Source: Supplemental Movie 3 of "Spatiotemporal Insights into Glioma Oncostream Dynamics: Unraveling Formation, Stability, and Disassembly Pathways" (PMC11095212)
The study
The authors culture GFP+ NPA mouse glioma cells and film them by time-lapse confocal microscopy to study how the cells move and arrange themselves, and how cell density, matrix, drugs and neurotransmitters affect this. The cells come from a C57BL/6 mouse tumour induced with the Sleeping Beauty transposon system (NRAS-G12V, p53 knock-down, ATRX knock-down).

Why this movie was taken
It is the basic time course with no drug described. The adherent cells are grown in serum-containing medium on a glass-bottom dish coated with poly-D-lysine and laminin. Green is GFP, encoded by the knock-down plasmids, and marks the tumour cells. Single panel, 20X lens. The paper says 24 h of imaging; there is no clock or scale bar in the frames shown. The frame interval, field size and seeding density are not stated for this movie, and 201 frames over 24 h does not match the 5 or 10 min intervals listed for the paper's other long movies.

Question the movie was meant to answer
How do the shape, spacing, orientation and movement of the glioma cells compare across the recording, and does this differ between regions of the field?

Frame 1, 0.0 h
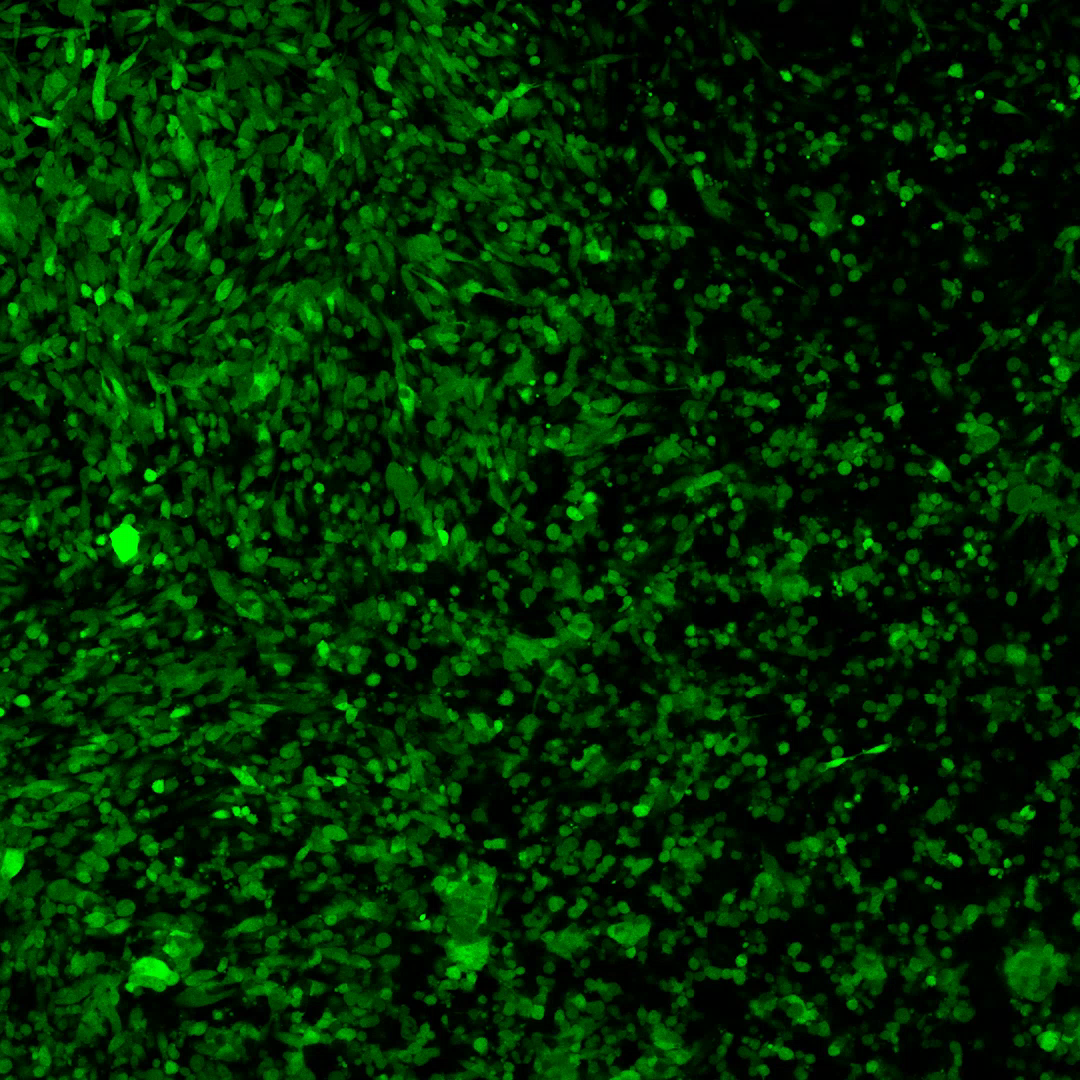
These mouse glioma cells, driven by mutant NRAS with p53 and ATRX knocked down, fill their cytoplasm with GFP, so the signal outlines each cell body but says nothing about cytoskeleton or matrix. On laminin, such cells normally grip through integrins, push out an actin-driven leading process and pull the rear forward by myosin contraction. In other cultures of spindle-shaped cells, crowding alone makes neighbours line up, because elongated bodies that collide turn parallel. The recording can test whether these cells elongate, align and move together, and whether that depends on local density.

The culture already starts uneven. On the denser side many cells are spindles lying nearly parallel to their neighbours, and the shared axis changes from steep in the upper part to shallow in the lower part, as in the close-up, so order is local rather than field-wide. Rounder cells are mixed in. Across the sparser side most cells are round, single or in small clumps with bare gaps between them, and only a few are stretched. The round cells may be poorly attached, dividing or dying, or the optical section may cut them above the substrate. A few very large bodies could be giant polyploid cells or tight aggregates. Movement cannot be judged yet.

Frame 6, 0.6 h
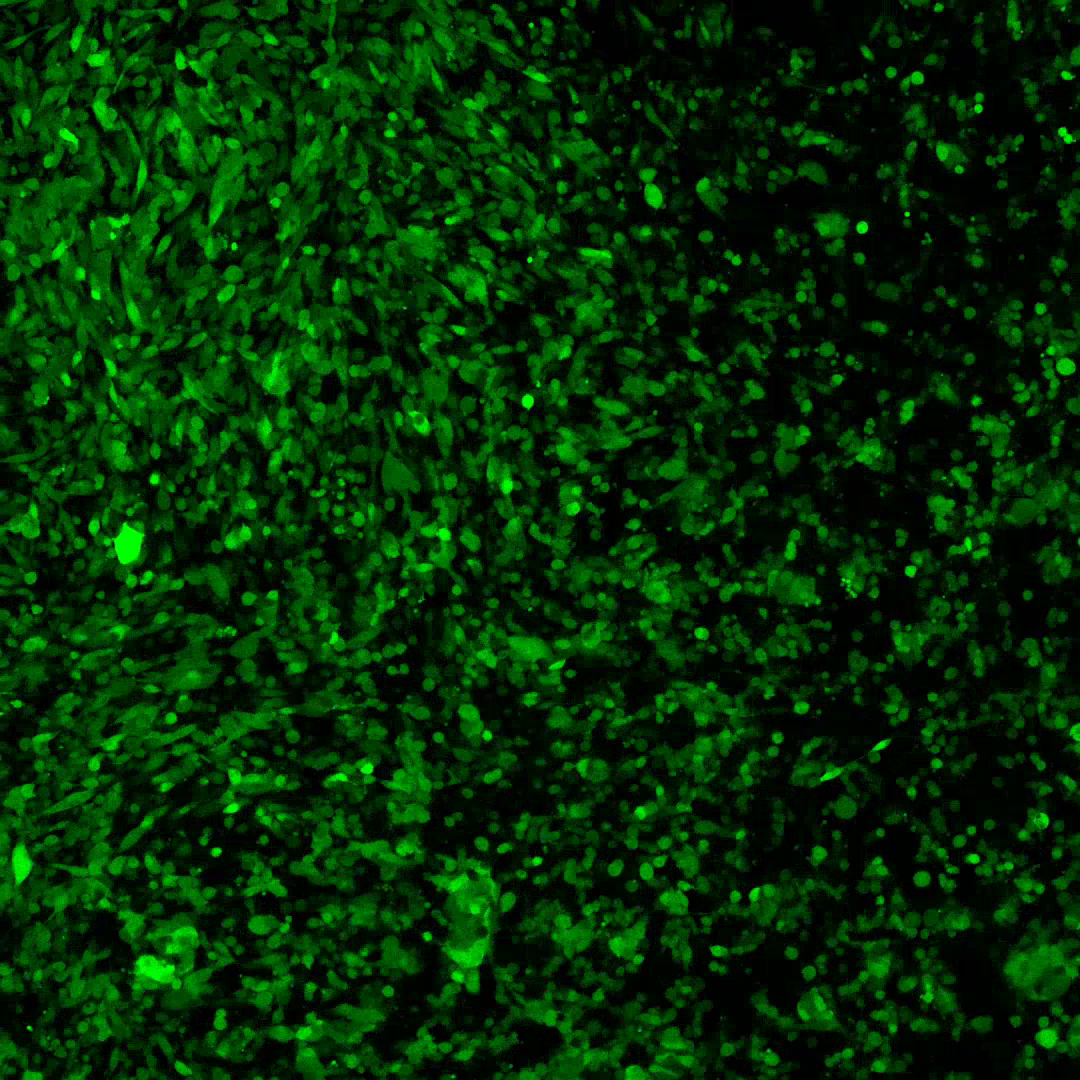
The glioma cells are already motile, but over about half an hour they move individually, within an order that holds. In the dense middle, one cell with a dark, GFP-poor interior (nucleus or vacuole) creeps down by roughly a body length while the long process behind it shortens until it is no longer visible. This fits a rear that detaches and is pulled in by myosin contraction, though the movie shows no force or adhesion. Just below, a large, pale cell shifts slightly the opposite way and tapers into a process pointing up, so adjacent cells do not share one direction. That cell behaves as one polarised giant cell rather than an aggregate; its ploidy is unknown.

Spindles keep their steep axis above and shallow axis below. Parallel alignment therefore need not mean a common heading, and no collective stream is evident yet. The brightest large bodies barely move. Sparse-side cells remain mostly round, and a bright stretched pair there holds its place. Many small round cells cannot be followed reliably.

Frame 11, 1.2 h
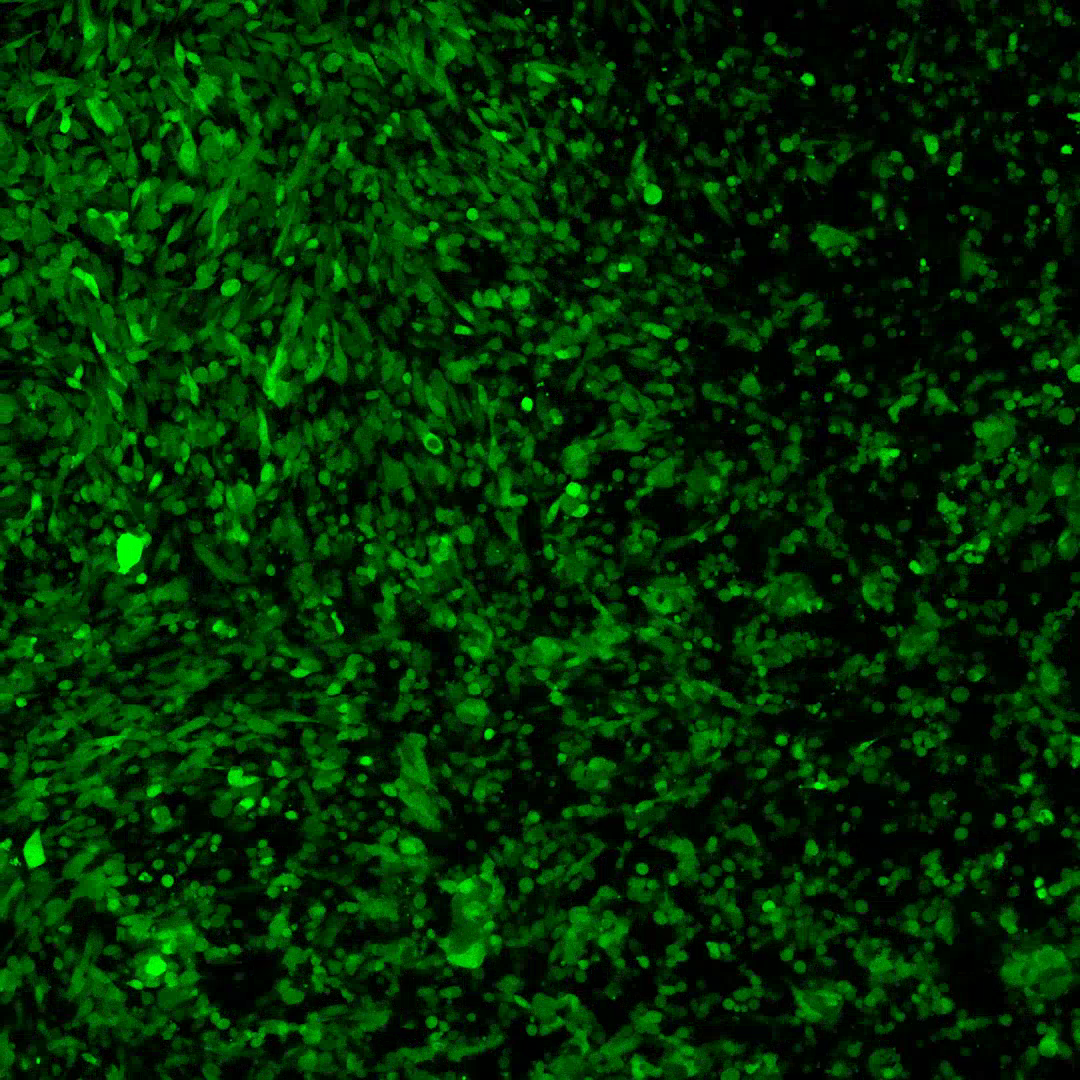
The dense side is keeping its alignment, while individual cells within it change shape and move at different speeds. Toward its centre, a bright cell lengthens along the steep local axis from a compact body into a teardrop. This fits crowding that guides protrusion, though a small focus shift may also make the surrounding spindles look more orderly.

The ring-shaped cell moves roughly another body length down and sideways, with no trailing process. Its dark interior is probably a vacuole or an engulfed unlabelled cell; my earlier option of a nucleus is less likely, because untargeted GFP normally enters nuclei. The giant pale cell below loses its tapered outline, so it has either changed shape or left the optical section, and its polarity no longer shows a heading.

At the edge of the sparse region, a bright irregular cell rounds up in place, through mitotic rounding or loss of adhesion; no division is seen. The stretched pair there fades late. No collective stream is apparent.

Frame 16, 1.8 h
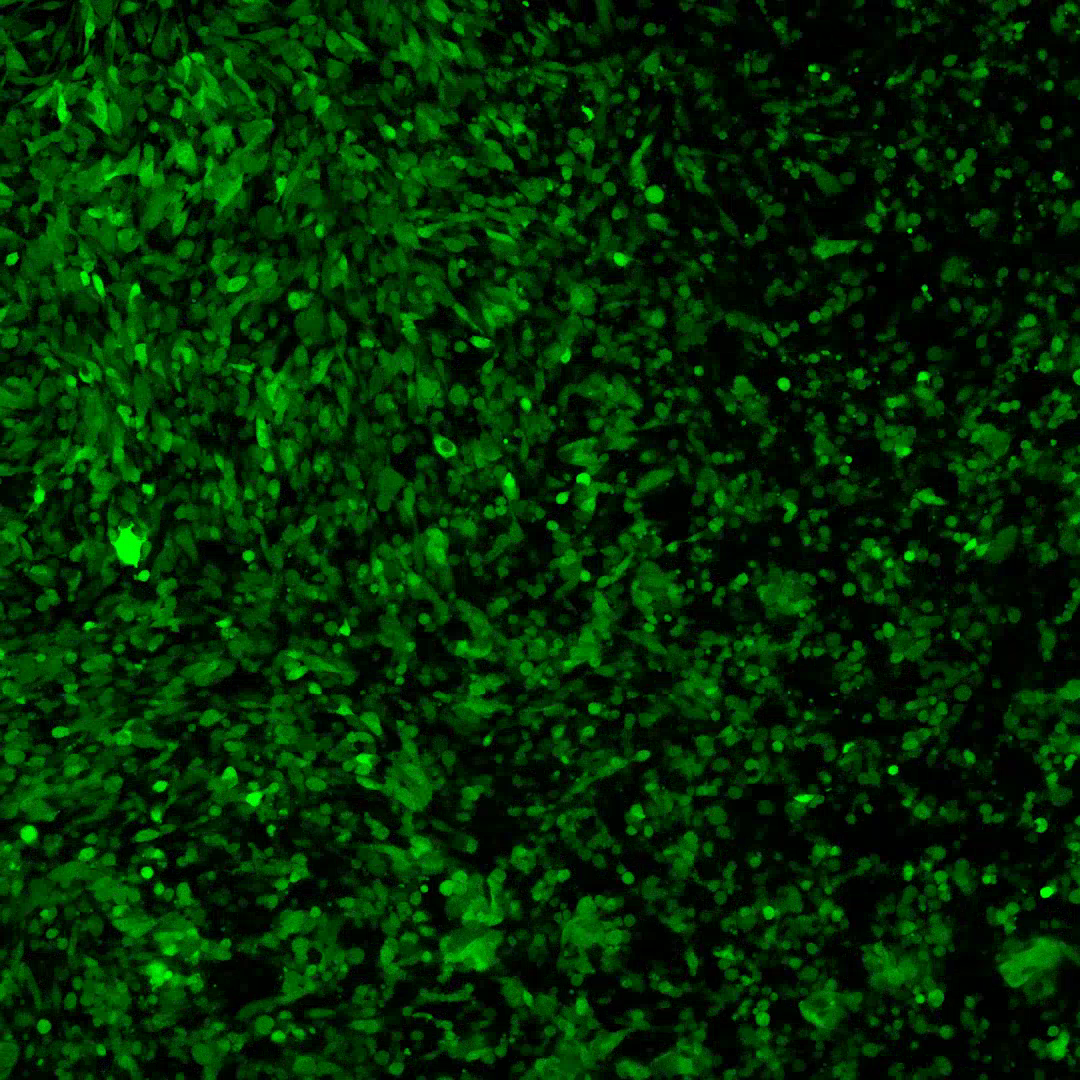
The dense-side cells keep their shared axes while individuals change shape quickly. Near the middle, a group of long, steep spindles shortens into more variable bodies, but across the steep and shallow regions the cells are as well aligned as at 1.2 h, so this is probably local drawing-in of processes rather than a loss of order. The cell that had lengthened into a teardrop is short, broad and dim again, so its elongation was not the lasting, crowding-guided extension I suggested.

Near the lower edge of the dense side, a bright diamond-shaped cell draws in its points and becomes a smaller sphere, as expected of mitotic rounding or detachment; it has not divided. The brightest giant stays put, but its smooth margin turns scalloped, with dark pockets, probably vacuoles or gaps between retracting processes. The ring-shaped cell slows and stretches into a pointed oval.

In the upper sparse region, a bright sphere is replaced at 1.8 h by two similar, smaller bodies lying side by side, as expected of cytokinesis, so some round cells here are dividing rather than dying. Nearby, a broad irregular cell narrows into a tapered shape, so low density does not prevent polarisation. I still see no one-way flow.

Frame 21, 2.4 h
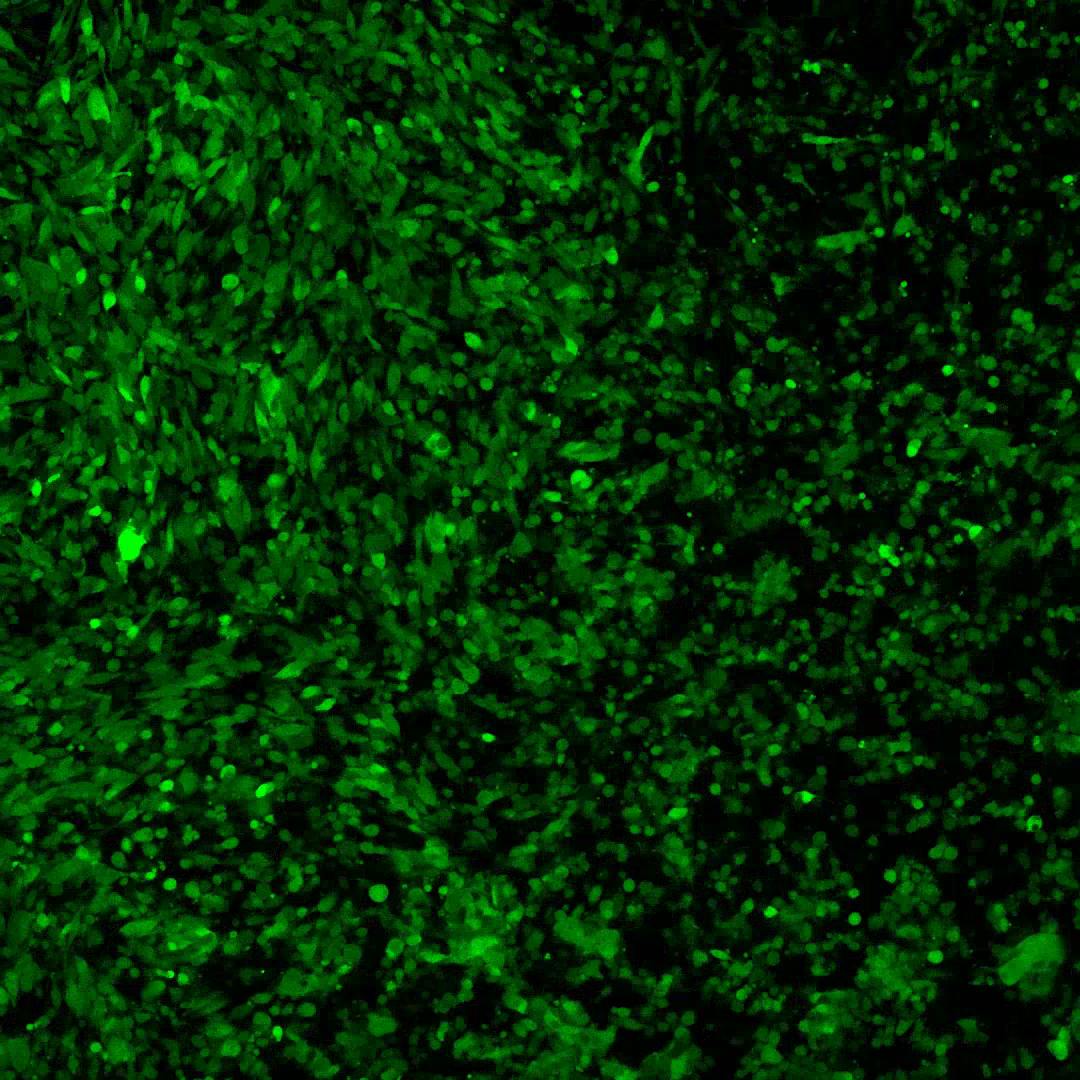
The dense-side glioma cells still have their shared axes, steep in the upper part and shallow in the lower band, and the strength of that alignment has barely changed since the start. The crowd's pattern is therefore steadier than the shape of any one cell in it.

Within that order, many cells remodel with little net travel. The brightest giant loses its dark pockets and ends narrower, with a few short spikes, while barely moving. Such quick reversal favours gaps between folding or retracting edges over stable vacuoles. The ring-shaped cell stalls and becomes rounder and dimmer, so its earlier travel was a burst, not steady migration.

On the sparse side, a second round cell splits at 1.9 h into two equal bodies that stay in contact, again the look of cytokinesis. The tapered cell shifts slightly and stays stretched, and a slender cell becomes visible above it, probably gripping laminin without crowded neighbours. Most cells there remain round. Local alignment persists without any one-way flow.

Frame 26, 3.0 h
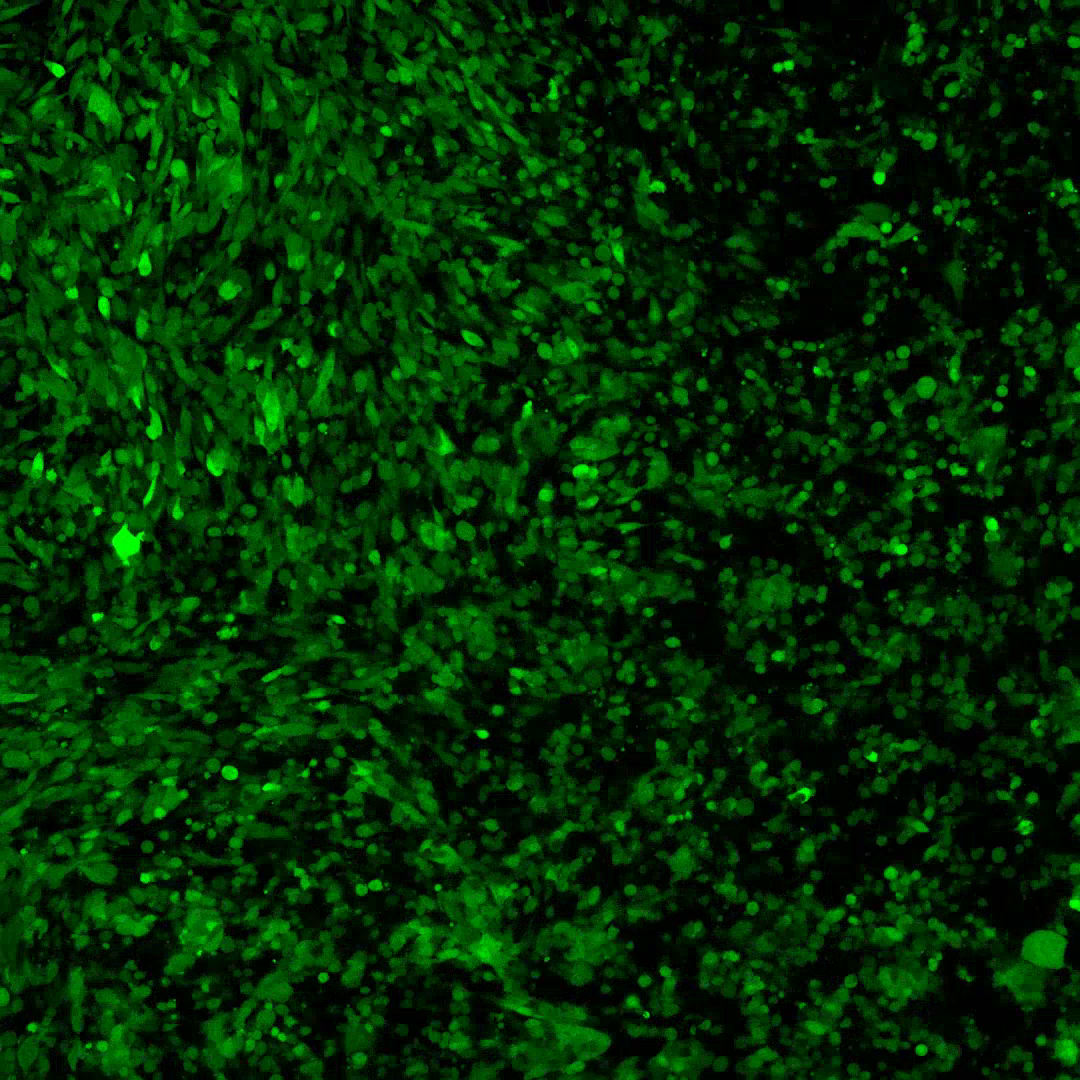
The dense-side glioma cells are moving along their shared axis in both directions, which suggests alignment without a common front and rear. In the steep upper region, one bright teardrop-shaped cell climbs about a body length, while its neighbour and another bright cell farther down shift slightly the opposite way. Such two-way sliding is common in aligned spindle-cell cultures. The shallow lower band keeps its axis.

The brightest giant stays anchored but broadens and becomes star-shaped, so it is probably extending and retracting edges in several directions at once. The ring-shaped cell gains an upward point and its dark interior is no longer visible. That weakens a lasting vacuole, although the section may now miss it.

On the sparse side, a ragged giant becomes a smooth, round body beside a dimmer one. It may have rounded up, or two overlapping bodies may have separated. The tapered cell higher up shifts a little and bends into an arch, so isolated cells also remodel.

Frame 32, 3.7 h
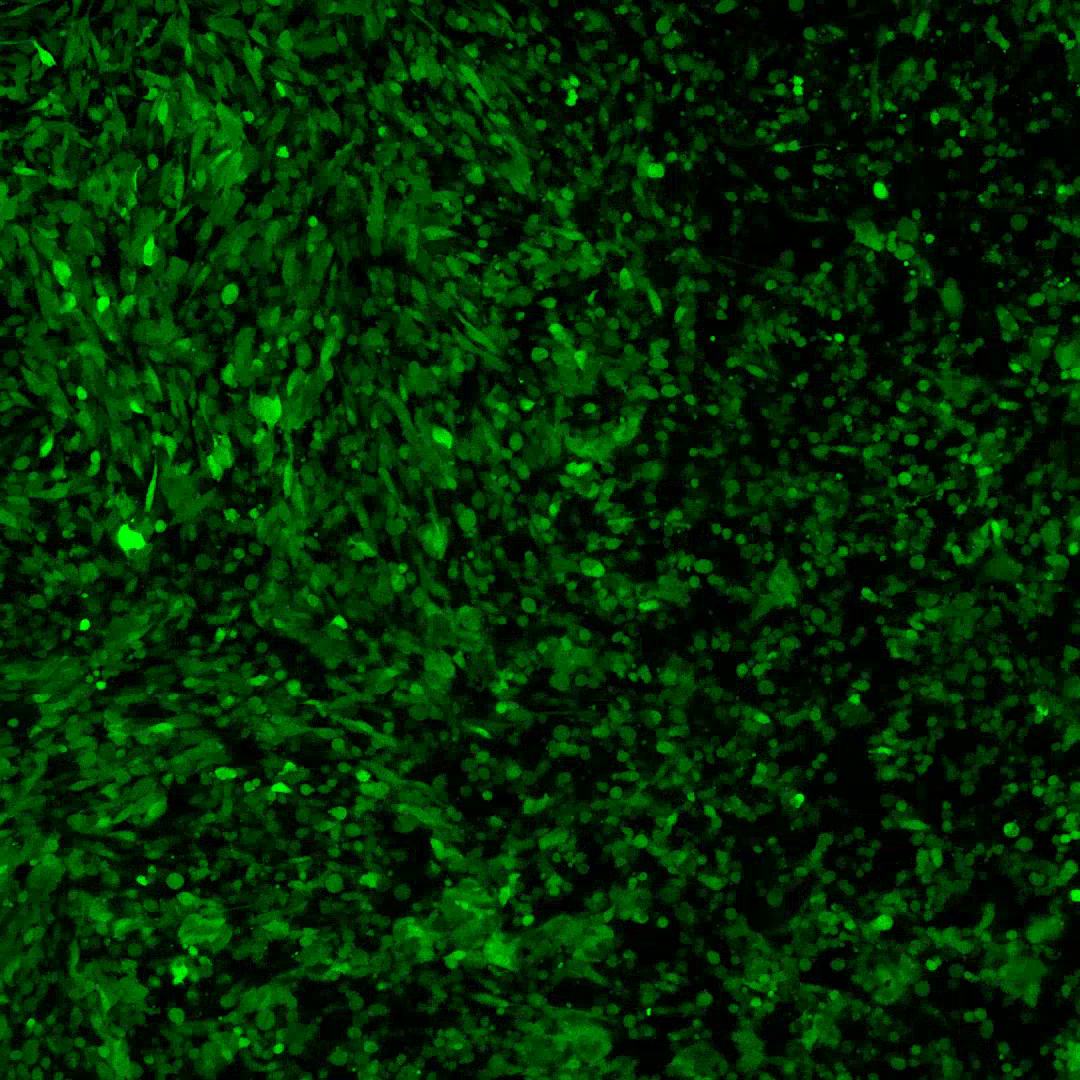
The glioma cells keep switching between compact and stretched shapes while the dense side's overall pattern holds. Near its border with the sparse region, a plump oval cell gives way to thin, parallel spindles on a diagonal axis. It may have narrowed among its neighbours, or spindles just below may have come into focus. At the far upper edge, a compact cell advances by about a body length and points a fine process along its path, consistent with protrusion-led migration.

Other cells go the opposite way. The brightest giant stays put but draws in most of its star points within the interval, so its multidirectional spreading was temporary. Above it, a slender cell extends a long, thin upward process, while a ragged bright cell in the dense middle becomes compact.

On the sparse side, the arched cell loses its arms and becomes a ragged patch, and at about 3.6 h another round cell splits into two equal bodies, so division continues there. The smooth giant shrinks and then fades after 3.4 h, probably by flattening or leaving the optical section; no burst or division of that cell is visible. Dense-side cells still move both ways along their axis, with no one-way flow.

